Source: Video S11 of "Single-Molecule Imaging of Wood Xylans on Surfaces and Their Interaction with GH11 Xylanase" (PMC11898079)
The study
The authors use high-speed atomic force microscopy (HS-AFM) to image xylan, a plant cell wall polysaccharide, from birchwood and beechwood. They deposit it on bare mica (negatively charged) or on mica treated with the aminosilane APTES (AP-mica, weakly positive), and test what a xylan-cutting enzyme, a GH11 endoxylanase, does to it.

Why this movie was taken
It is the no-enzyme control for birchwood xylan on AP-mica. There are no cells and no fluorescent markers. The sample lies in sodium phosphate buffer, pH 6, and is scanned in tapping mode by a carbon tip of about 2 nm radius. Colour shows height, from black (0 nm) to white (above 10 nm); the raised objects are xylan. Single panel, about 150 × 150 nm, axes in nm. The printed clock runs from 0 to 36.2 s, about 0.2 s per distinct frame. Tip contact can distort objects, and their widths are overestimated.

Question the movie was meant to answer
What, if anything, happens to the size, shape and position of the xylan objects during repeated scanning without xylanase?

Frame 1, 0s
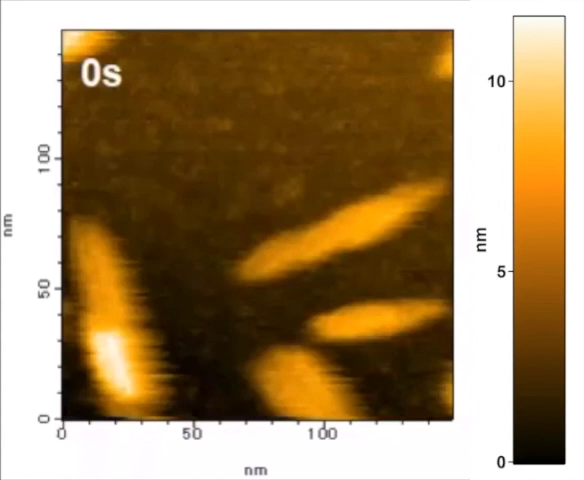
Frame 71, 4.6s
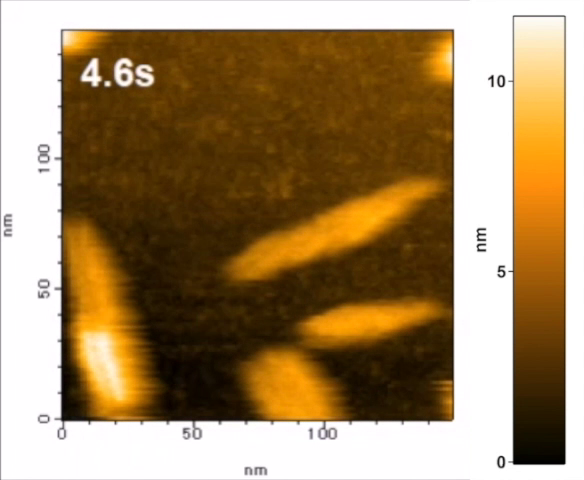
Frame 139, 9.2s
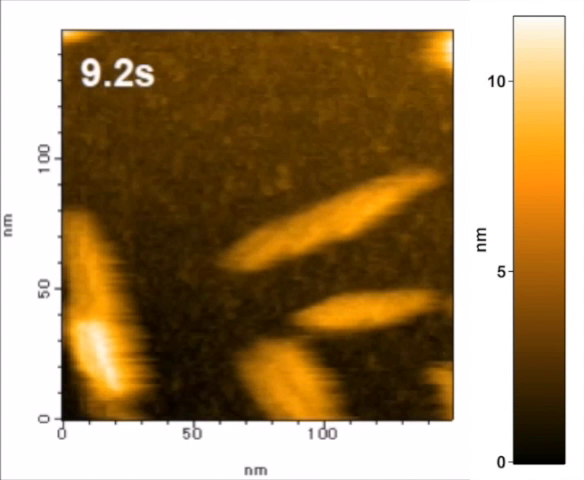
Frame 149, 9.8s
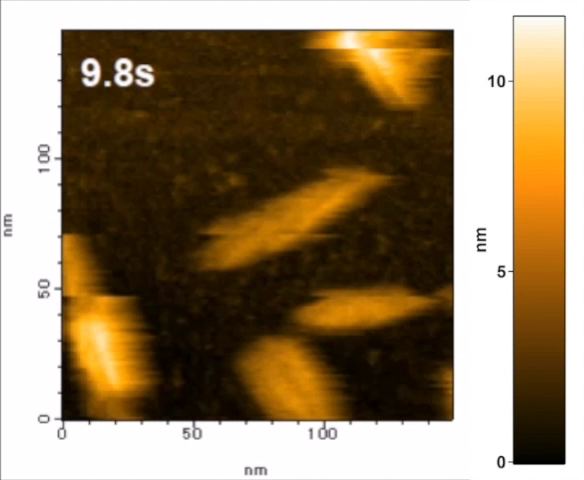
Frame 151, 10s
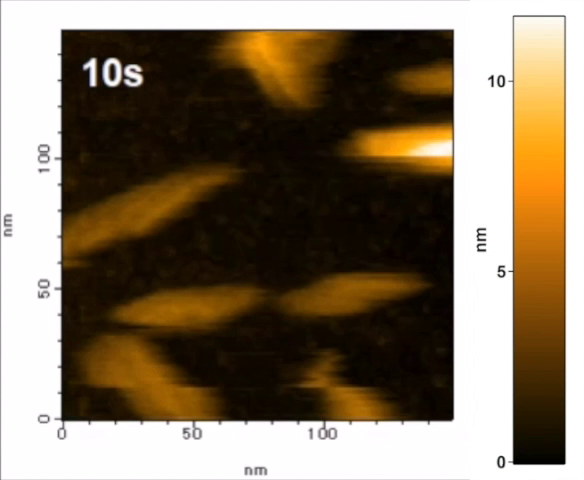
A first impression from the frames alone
Rods share a spindle form with lengths close to an extended xylan chain. Seen in frames: separate rods, mostly about 45 to 100 nm long and 3 to 6 nm tall, taper at both ends. Established knowledge: extracted hardwood xylans are commonly around 100 to 200 xyloses long, and an extended xylan helix rises about 0.5 nm per xylose, giving roughly 50 to 100 nm. Inference: the chains may lie extended and parallel, with rod length set by chain length and tapering by the spread of chain lengths. That differs from random aggregation and would predict where GH11 shortens rods and where it only thins them. The match may be coincidence, since the chain length of this sample is not given and tip width blurs the ends.

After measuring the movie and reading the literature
Xylan rods about as long as one chain
On a weakly positive surface, birch xylan forms spindle-shaped rods (13 measured) whose average length, about 64 nm, equals that of a single stretched chain, as the paper's own numbers already show; whether chain length causes this is untested, and taller rods being longer argues for other causes.

Birchwood xylan on weakly positive mica appears as separate spindle-shaped rods. In 13 complete, isolated rods I measured a length of 63.8 ± 19.8 nm at a low threshold, 53.3 nm at half height, and a height of 5.2 nm. Eight of 13 fall inside both of the reader's size ranges. All 13 slope down toward the ends and 12 also narrow. Simulated blunt rods scanned by 2–10 nm tips do neither, so the spindle is not simply the tip. Two rods followed without enzyme keep their length to within about 1 nm. Tapered rods occur in all three other positive-mica movies opened, and not in the one bare-mica movie, where single chains are seen.

The tests that would show chain length to be the cause, size-fractionated xylan or diffraction, cannot be run here. The first reader thought the chain length was unknown, but the paper gives it: single birch chains 62 ± 28 nm, 64.5 nm by calculation, assemblies 61 ± 20 nm. The match is thus in print as numbers, though not remarked on. The authors speculate that chains fold over each other; their schematic draws them straight.

What can be measured leans against the simple version. Longer rods are taller (rank correlation 0.81, or 0.77–0.81 after correcting height bias), as growth in more than one direction would give; but length does not follow width, which counts against even growth. Bundles of 50–100 randomly drawn chains should differ by 3–10 nm, while rods differ by about 20 nm. The chain number is my estimate. Beechwood chains are longer by calculation without longer rods, a weak point because measured single chains are equal. A neutron study finds xylan flexible in DMSO, with dense aggregates.

The enzyme movies do not settle it. In one rod (si_010) width falls 36% and length 10–15%, as if sides were peeled, but the losses in nanometres are similar, as in even erosion. In the other (si_009) length falls 20% and width only 11%. Tip changes add error, since the si_010 rod re-widens late.

I confirm the shape and the length match and leave the mechanism open: about 55% for growth or packing not governed by chain length, about 20% for extended parallel chains. Spindle-shaped xylan nanocrystals are known from another preparation. Limits: 13 hand-picked rods, heights read from a colour map, tip broadening, and an open-access literature search.

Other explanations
1. Extended, parallel chains with rod length set by chain length (about 20%). For: rods 61–64 nm, single chains 62 nm, calculated chain 64.5 nm; in si_010 (1 of 2 enzyme rods) half-height width falls 36% but length only 10–15%. Against: in the other, si_009, half-height length falls 20% (47.6→38.3 nm) and width only 11% (12.6→11.2), with height −37%. Even in si_010, losses in nanometres are similar (width 4.4; length 3.7 at half height, 6.7 at threshold), as even surface erosion would give, and height falls just 12%. Random bundling gives too little spread, so chains would have to sort by length or join end to end.
2. Folded ordered assemblies, the authors' speculation (about 20%, inside the best explanation). For: a solution study fits a persistence length of 0.9–1.5 nm in DMSO. Against: no fold length or internal structure is resolved.
3. Taper caused by tip or scan (about 5%). Against: blunt-rod simulation. Tip effects do matter: in simulation a blunt 55 nm rod appears 5–15 nm longer, and the si_010 rod thins at 128 s then re-widens by 149 s.
4. Rods formed in DMSO and captured by AP-mica (about 18%; overlaps the others). For: dense aggregates over 50 nm in xylan/DMSO. Against: bare mica from the same solution shows mainly single chains.
5. APTES debris: unlikely; xylan-free AP-mica shows low dots and thin curved strands, no spindles (Fig S1c,d).

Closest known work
Nearest: PMC11898079 (source, opened): same rods, sizes and chain lengths; proposes folding and does not state the match. It cites needle-like linear-xylan nanocrystals (855 nm long, 10 nm high) and hexagonal platelets, known to me only through this citation. PMC8537821 (opened): sonicated xylan hydrate nanocrystals called spindle-shaped by AFM/TEM, about 21–46 nm; same shape and polymer class, made by ultrasound and dried, not tied to chain length in the passages read. PMC12993250 (opened): neutron scattering of glucuronoxylan in water and DMSO; flexible chains plus dense aggregates over 50 nm in DMSO; no spindle rods in the passages read. PMC4623076 (not opened, abstract only): rod-like xyloglucan on mica, 640 nm long. Left as new: only the length–height correlation and the bundle-spread argument, both small and from 13 rods.

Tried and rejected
Tip convolution as the whole cause of tapering: rejected for 2–10 nm tips. Length–height correlation as a threshold artefact: rejected by simulated correction. Taper as a fingerprint of chain-length spread: centre-aligned Fig S2b chains would give half-area/10%-area length 0.60 and 90%/10% 0.40 (from a check percentiles); rods show 0.70 and 0.26, a half-ellipsoid 0.75 and 0.33, so not discriminating. Xylanase thinning as proof of parallel chains: rejected; the two rods disagree and nanometre losses in si_010 are similar in width and length. Automatic measurement of si_013: 25 detections, several of debris, so only shape is used. Automatic tracking in si_009 fails or merges neighbours in some frames, so only half-height medians (13–14 frames each end) are quoted.

